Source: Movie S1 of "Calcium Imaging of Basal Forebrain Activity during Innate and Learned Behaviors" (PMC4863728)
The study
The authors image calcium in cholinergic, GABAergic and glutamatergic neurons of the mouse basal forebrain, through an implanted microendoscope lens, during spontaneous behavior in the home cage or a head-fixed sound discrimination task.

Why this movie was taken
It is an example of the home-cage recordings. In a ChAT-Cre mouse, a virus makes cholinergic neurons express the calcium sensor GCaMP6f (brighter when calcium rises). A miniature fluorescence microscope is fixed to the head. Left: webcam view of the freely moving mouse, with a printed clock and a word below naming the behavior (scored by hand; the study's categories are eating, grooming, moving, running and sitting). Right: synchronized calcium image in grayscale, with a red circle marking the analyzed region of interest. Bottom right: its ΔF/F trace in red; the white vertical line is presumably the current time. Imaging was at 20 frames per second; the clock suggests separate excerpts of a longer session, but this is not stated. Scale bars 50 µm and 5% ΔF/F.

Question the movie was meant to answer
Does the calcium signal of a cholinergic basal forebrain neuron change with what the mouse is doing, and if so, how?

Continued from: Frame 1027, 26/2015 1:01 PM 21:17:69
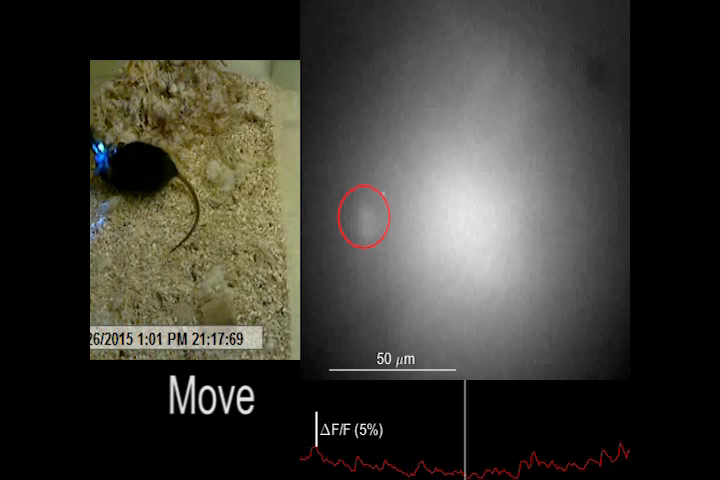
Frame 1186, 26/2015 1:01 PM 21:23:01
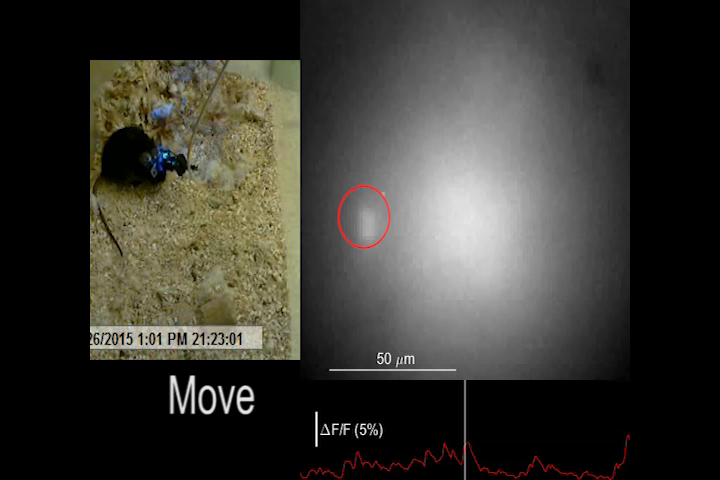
The cholinergic neuron wakes modestly from its low-calcium state, and its strongest activity comes after the mouse has finished turning. The animal swings its head from the side wall to the far end of the cage and then back across the nest, pivoting the trunk behind it. The first part of this swing, up to about 21:18.6, leaves calcium flat. A transient of about 3% appears only near 21:19.7, with the body already reoriented, and then partly decays.

From about 21:21.5 ΔF/F climbs in small steps to roughly 5% above its low point, in peaks near 21:21.9, 21:22.4 and now, and the soma brightens in place. Over the last second the mouse has hardly changed posture, so gross movement, and motion artifact with it, explains this rise poorly.

Probably a few short spike clusters add calcium before it is cleared. Sniffing, attention beside the nest or gradually rising arousal could drive them, but the response remains far weaker than the 16–22% bursts around exploration.

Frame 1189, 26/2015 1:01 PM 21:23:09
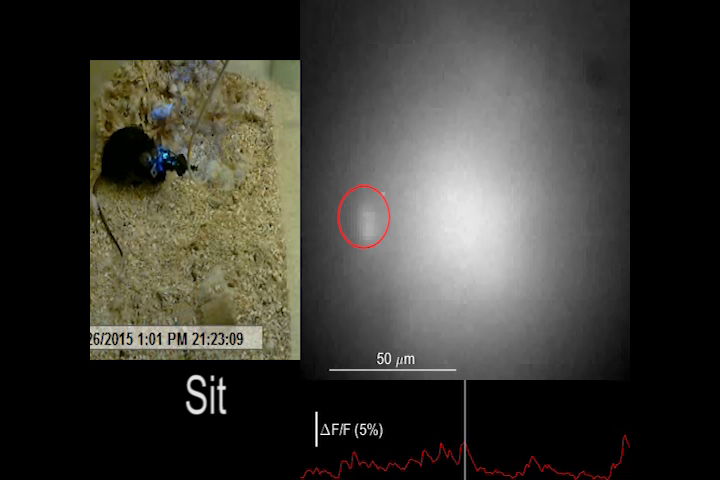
The cholinergic neuron is at the crest of its small transient as scoring switches from Move to Sit, so the new label begins with calcium that entered beforehand. Less than a tenth of a second has passed: ΔF/F holds about 4–5% above its recent low point, and the soma keeps roughly the same brightness and place.

The mouse does not visibly change. It stays hunched beside the nest with its head and tail where they were, having been nearly still for about a second. The switch therefore marks a scoring boundary rather than an abrupt stop, and this peak is neither clearly a movement response nor evidence that sitting excites the cell.

The trace ahead falls by 3–4% within about half a second, which would fit thinning spikes and calcium clearance. Later bumps, the last reaching about 6%, will test whether the neuron can become active without obvious body movement.

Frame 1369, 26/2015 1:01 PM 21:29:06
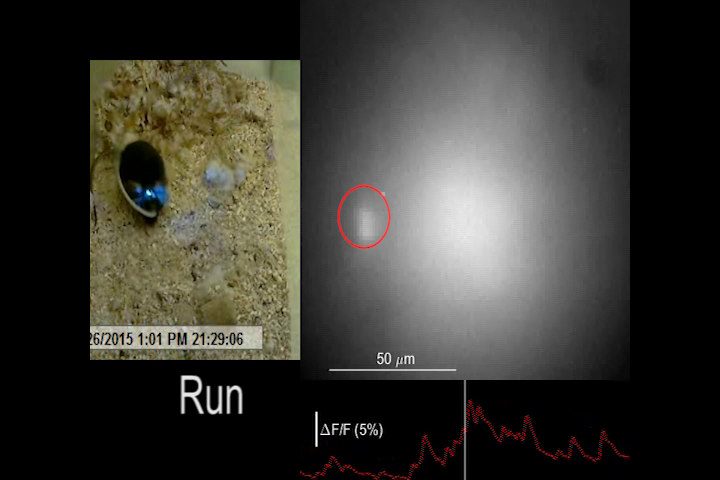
The cholinergic neuron goes quiet while the mouse sits, then reactivates as the animal rouses and leaves the nest. The small transient decays within about half a second, as calcium is cleared with few new spikes, and ΔF/F stays near its low point for most of the next four seconds while the mouse holds its posture. One bump of 2–3% near 21:25.1 comes without visible movement and is largely confined to the soma, so a short spike cluster can probably occur in a still animal, perhaps from sniffing or a flicker of alertness.

Scoring changes to Move near 21:27.2 with only slight stirring of the head. Calcium starts to rise near 21:27.4 and reaches about 6% near 21:27.9, just as the head turns, then dips to about 2%. The hindquarters and tail have hardly shifted, so this burst follows the first stirring but precedes clear displacement. The surrounding glow brightens with it, so neighboring cells or a small focus change could contribute. Calcium climbs again from about 21:28.5, as scoring becomes Run, to about 7% as the mouse runs along the wall, and the soma brightens in place. Rising arousal followed by run-related drive would fit, with the response so far weaker than when leaving food.

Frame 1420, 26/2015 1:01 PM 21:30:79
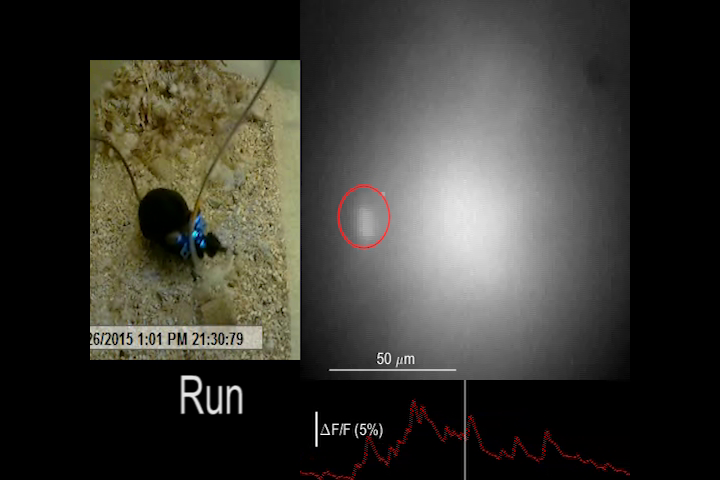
The cholinergic neuron reaches its strongest burst of this later excerpt while the mouse runs along the wall, then loses much of it before the run slows. ΔF/F peaks near 11% around 21:29.2, with a second peak about 0.3 s later, probably two close spike clusters. By 21:30.1 it has fallen to about 5%, as clearance outpaces new calcium entry, a decline that began while the animal was still advancing. This again fits a response concentrated near the start of running rather than one sustained by locomotion. Cholinergic axons recorded in cortex during prolonged movement bouts instead stay active throughout (PMC10238096), so this cell may differ or may be following something other than locomotion.

The hindquarters nearly stop by about 21:30.2, and the head turns from the wall toward the open cage. Calcium hovers at 5–7%, above its sitting level, so some spiking probably continues in a roused animal, and the turn has not yet produced a clear burst.

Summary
Basal forebrain cholinergic neurons release acetylcholine in cortex and are known from other work to be active during arousal. Their spikes admit calcium, which brightens GCaMP6f; falling signal reflects calcium clearance and sensor decay after firing thins. Here one neuron was near baseline during scored eating (03:53), then burst to about 15% ΔF/F as the mouse stirred to leave the corner (03:54.6–03:55.1) and to 20–22% as it ran. Activity was weaker while it scanned beside the nest (04:02), burst around new runs (04:03.5, 04:05.6), and fell almost to baseline by 04:13.5 while the mouse still ran. It stayed low with renewed eating, apart from small transients (04:45), then burst again on leaving the corner (steep from 04:50.1, after the body had begun to move), staying active for about four seconds. About 16 minutes later, a large turn brought no transient (21:17) and sitting was mostly quiet, but rousing and running raised calcium to about 11% (21:29.2) before it declined.

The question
Partly: this neuron's calcium changes with behavior, but loosely. It was low in all scored eating and most sitting, and highest around leaving food and starting runs. The frames at 03:53.1 (Eat), 04:03.23 (Run, burst beginning) and 21:30.79 (Run, calcium below its burst peak but above its sitting level) show the contrast. Labels alone do not predict it: Run at 04:13.54 is near baseline, and Move is low at 21:16.69 but reached about 20% above rest near 04:52. Grooming appeared once, early on carrying probable leftover calcium from a run-onset burst. The whole field brightened modestly with most bursts, so out-of-focus neighbors, focus or light changes may contribute, most of all at 04:12.4. The 04:53.3 peak and the flat signal during the 21:17 turn argue against this explaining everything. One cell, few transitions and hand scoring cannot establish a general rule or cause.

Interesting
First, bursts cluster around behavioral transitions and fade during continued running. The neuron may signal a change of state rather than speed. Cholinergic axons in visual cortex report locomotion as an on/off state, rising about half a second after it starts (PMC11281783), and axons across dorsal cortex stay active through prolonged movement (PMC10238096), so the fading here would be a departure from that picture. Moderately sure, since the order of calcium and movement varied and one run began on falling calcium. Align many transitions to tracked body motion, with simultaneous pupil or cortical recording.

Second, similar movements recruited it very differently: about 14–20% on turning out of the feeding corner, nothing detectable on a turn near the nest. Novelty, arousal or leaving food may set its gain. The difference is clear but its cause is a guess, and baseline shifts limit comparison. Vary hunger, food and cage familiarity while recording a calcium-insensitive control signal.

Third, some peaks came about 0.4 s apart (04:06–04:08, 04:51–04:52), and small transients occurred without visible movement (21:22–21:25). Spike clusters might follow breathing, sniffing or brief alertness. Low confidence, because head motion or noise could contribute. Record respiration and head acceleration, plus spikes or released acetylcholine.

